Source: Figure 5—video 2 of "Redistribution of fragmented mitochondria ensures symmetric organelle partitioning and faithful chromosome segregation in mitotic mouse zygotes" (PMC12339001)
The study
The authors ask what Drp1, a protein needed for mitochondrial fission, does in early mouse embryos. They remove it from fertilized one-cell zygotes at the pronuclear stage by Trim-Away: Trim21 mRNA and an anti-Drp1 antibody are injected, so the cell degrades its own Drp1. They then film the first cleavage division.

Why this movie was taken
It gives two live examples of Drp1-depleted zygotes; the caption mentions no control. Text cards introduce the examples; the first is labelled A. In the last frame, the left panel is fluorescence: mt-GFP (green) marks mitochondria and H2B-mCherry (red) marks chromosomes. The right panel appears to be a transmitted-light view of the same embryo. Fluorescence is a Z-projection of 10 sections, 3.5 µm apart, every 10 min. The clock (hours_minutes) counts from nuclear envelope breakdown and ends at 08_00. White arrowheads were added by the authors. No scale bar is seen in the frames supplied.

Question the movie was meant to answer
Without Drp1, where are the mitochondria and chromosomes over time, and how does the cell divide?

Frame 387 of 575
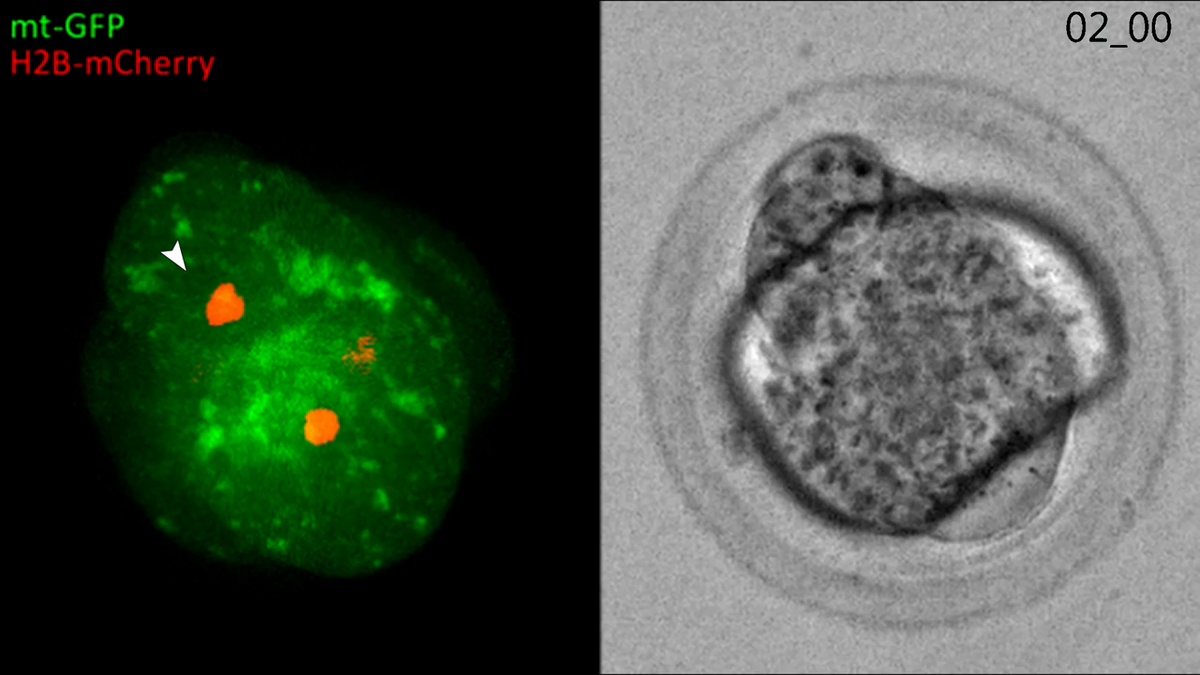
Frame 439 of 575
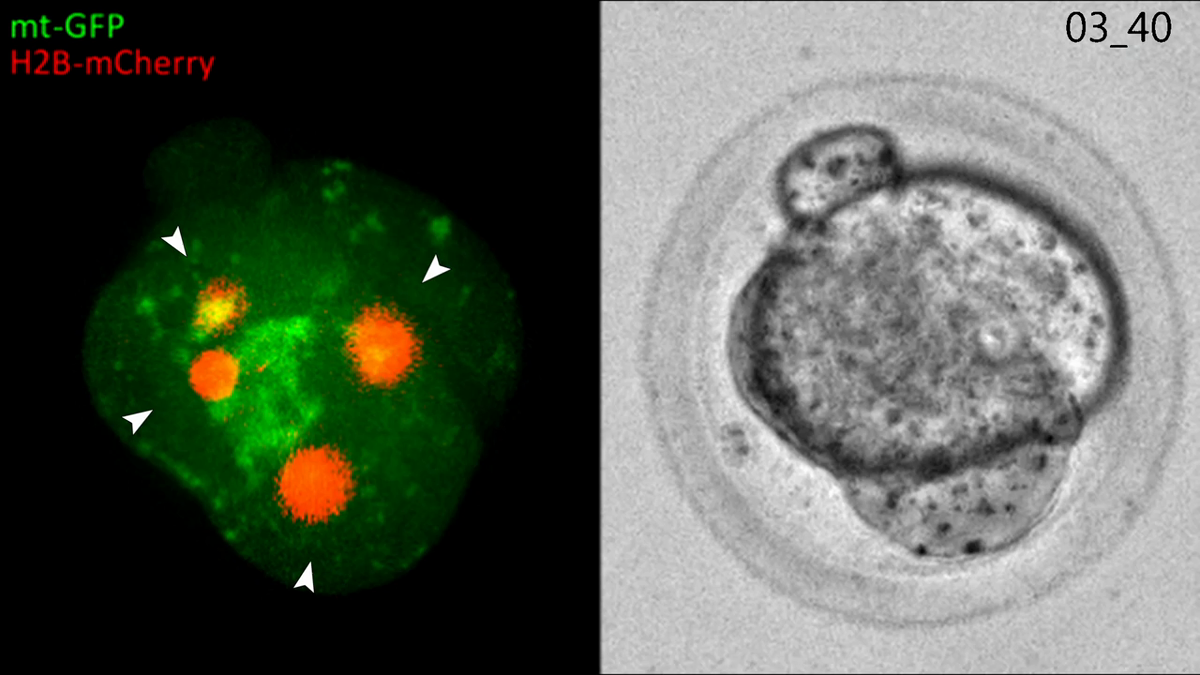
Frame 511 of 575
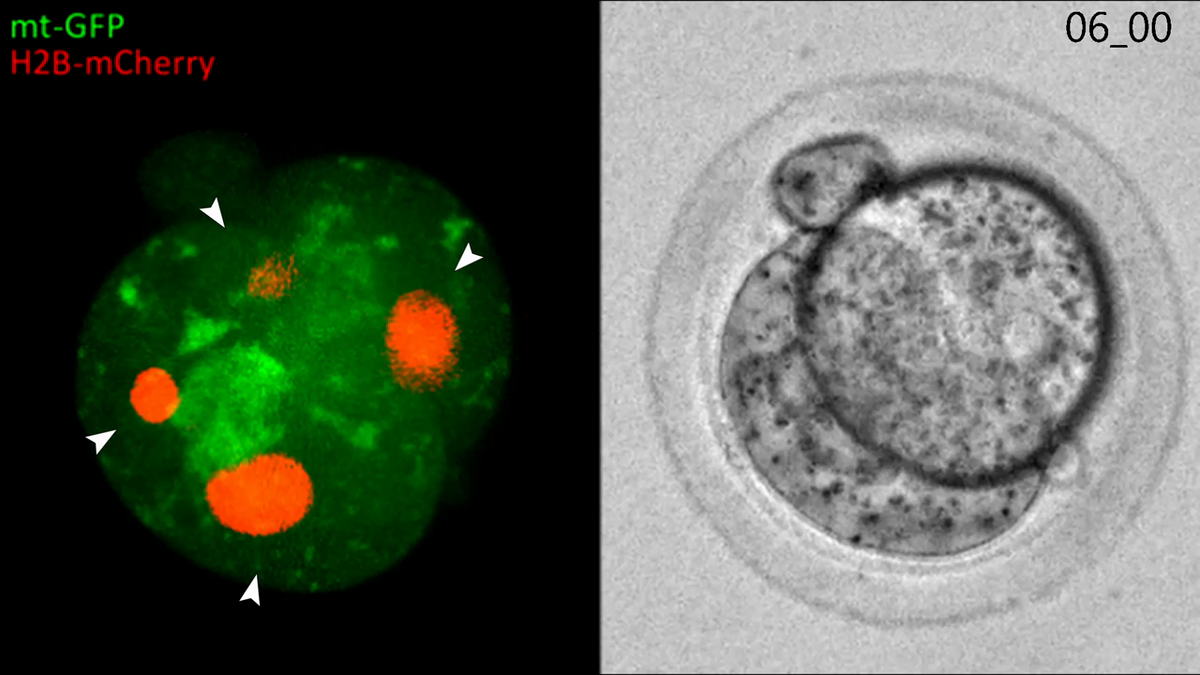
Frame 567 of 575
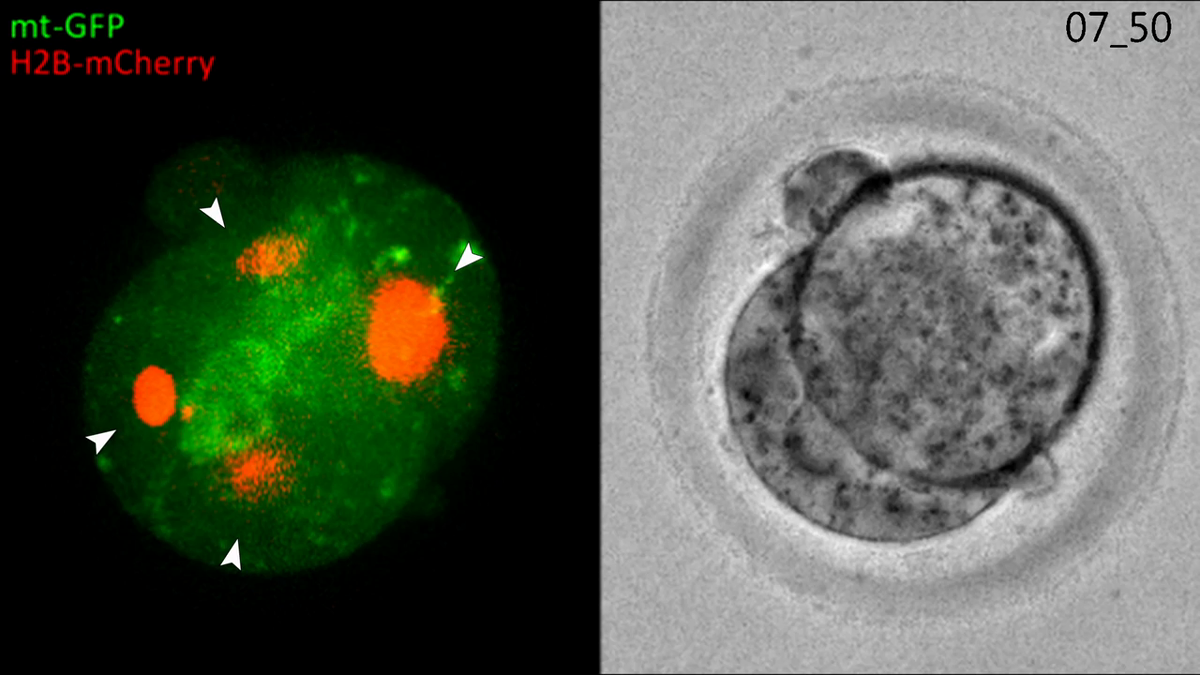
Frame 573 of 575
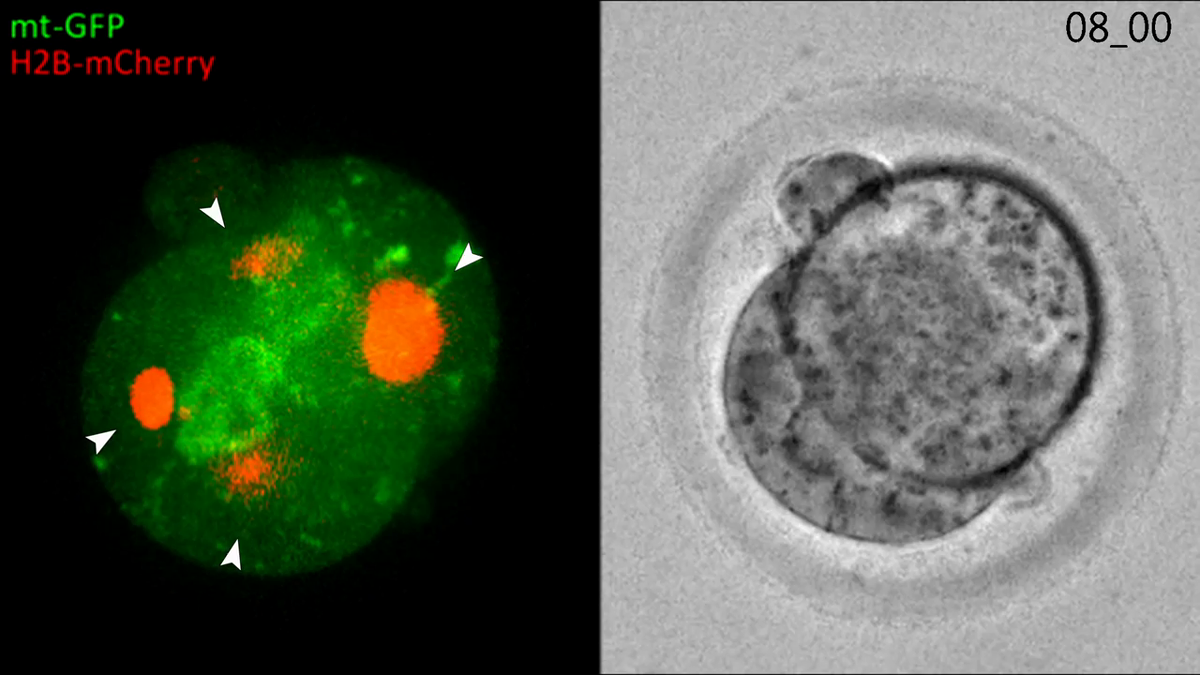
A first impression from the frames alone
Nuclear growth seems to follow the chromosome group of origin: the small group gives small nuclei, the large group gives large ones. Seen: at 02_00-02_10 the two in-depth telophase masses are about equally compact, one nearest the former smaller group and one nearest the larger. By 02_40 they differ, and by 05_50 the lower and right nuclei are broad ovals while the left stays small, sharp-edged and bright to 08_00. By position, the two on the smaller group's side would be its daughters and the lower and right ones the larger group's. Known: parental pronuclei differ in size in the mouse zygote, and nuclear size generally depends on import and cytoplasm. Inference: if the left and lower nuclei share a blastomere, they grow differently in common cytoplasm, so a difference carried through mitosis (parental chromatin, ploidy or import capacity) is possible. The notes recorded unequal sizes but not this link to origin. Depth is a weak excuse for the sharp left nucleus, but a strong one for the faint fourth.

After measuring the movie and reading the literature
Unequal nuclei in one cell; inheritance unproven
In one mouse embryo lacking Drp1, two nuclei that start at about the same outline size and end up in the same cell grow very differently, one staying about three times smaller in outline, but whether size is passed down from the original chromosome group is untested there and not clearly seen in a second embryo.

The test that would decide this claim cannot be run here: the movie has no parental marks, no full-depth volumes and saturated H2B. In the one other embryo that allowed a comparison, the rule was not clear. So the cause is untested.

When Drp1 is removed, a mitochondrial clump keeps the parental chromosome sets apart. Each divides alone, so a daughter cell can receive two nuclei. The first reader noticed that nuclear size in example B seemed to follow the group of origin.

What is seen, in 1 embryo: two sharp telophase masses are alike in outline (1147 v 999, then 1257 v 1482 px). The left nucleus stops near 2000-2400 px while the lower reaches 6000-6700, a ratio of 2.4-3.3 across thresholds. Depth alone is an unlikely cause: when the imaged slab shifts before f539, lower drops out and right enters at about 6100, but left stays at about 2100. Left and lower share a blastomere outline.

What is weaker: pairing by position puts left and top together. Top is near focus only at 03_00-03_10, when it resembles left (2557-2640 v 2177-2259) and the other pair is larger at f426 and f436. Other frames disagree: right measured 1028-1801 at f410-421 and lower 2615 at f431, all soft-edged. That the left group began smaller is not established.

In Figure 5 video 1, pronuclei of 5036 and 7435 px give four nuclei at 03_00 with one clearly small. Two nuclei of different origin tie. Group means lean the predicted way by about 13% at a low threshold, and sisters differ 1.1- to 1.5-fold depending on threshold. This neither supports nor firmly excludes the rule. A fixed Trim-Away embryo in Figure 4 supplement 1B has two nuclei in one cell that differ only mildly by eye.

A small H2B body, perhaps a micronucleus, lies beside the small nucleus. I favour faulty chromosome delivery or nuclear reassembly on that side (about 40%, inferred), over local space or membrane (25%), parental chromatin (20%) and projection (15%).

The paper shows this embryo in Figure 5 supplement 1D, but the text I searched does not discuss nuclear size. The nearest paper, PMC4913252, already notes unequal nuclei in one mouse cytoplasm and suggests chromatin state. What remains is one striking example after separate mitoses, with no tested cause.

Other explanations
1. Parental chromatin difference carried through mitosis (about 20%). For: mouse pronuclei differ in size and PMC4913252 suggests chromatin state; sisters matched at 03_00 in this embryo; in Figure 5 video 1 group means lean the expected way by about 13% at a low threshold. Against: in that movie pronuclei of 5036 and 7435 px give left 2274 and bottom 3345 v top 3858 and right 3265 at half-maximum. Bottom and right, of different origin, tie at every threshold. Sisters left and bottom differ 1.1-fold (threshold 35) to 1.5-fold (half-maximum), so that difference depends on threshold. No parental mark.
2. Local environment: thin lobe, or uneven ER/membrane near the clump (about 25%). For: left lies in the tapered part of a crescent blastomere; ER is trapped in clumps; lobes were separate until about 03_30. Against: the gap widens after the lobes merge; left also bordered the clump.
3. Depth or projection (about 15%). For: only about 31.5 micrometres is imaged; an elongated nucleus seen end-on would look small. Against: left is sharp and constant across the stack shift.
4. Bloom or threshold choice for left v lower: rejected.

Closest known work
PMC4913252 (opened), nearest: notes two nuclei of highly distinct size in the mouse one-cell embryo and suggests chromatin state; a transport inhibitor shrinks nuclei. Differs: pronuclei before mitosis; its binucleate blastomeres had normal mean size. Left as new: a large difference between two nuclei after separate first mitoses, in one embryo.
PMC12800424 (opened by keyword): altered DNA-to-cytoplasm ratio in mouse embryos, small 2-cell nuclei, binucleate cells; not unequal growth within one cell.
PMC8563290 (opened by keyword): bovine dual spindles; cites Reichmann 2018 for unaligned spindles giving binucleate blastomeres; no nuclear size comparison in passages read.
Abstract only: PMC9528162, parental genomes to distinct bovine blastomeres; PMC6972754, segregation errors and micronuclei in mouse embryos; PMC8491657, sibling nuclei of different size in fly neural stem cells.

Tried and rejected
Focus as sole cause for the left nucleus: unlikely, given the stack shift before f539. Bloom for left v lower: rejected. Other sister pairings: poor midpoint fit. DNA by integrated H2B: not possible in the main movie (saturated). In Figure 5 video 1 at f155, summed H2B is lowest for left (347 v 455, 475, 506 at threshold 35), but that mixes depth and import with DNA. Example A: overlap and focus. Figure 3 video 1: one nucleus per cell where viewed, and the two nuclei often merged in segmentation. My first report said sisters in video 1 differ 1.5-fold; fixed thresholds reduce that to as little as 1.1, so it is corrected here.

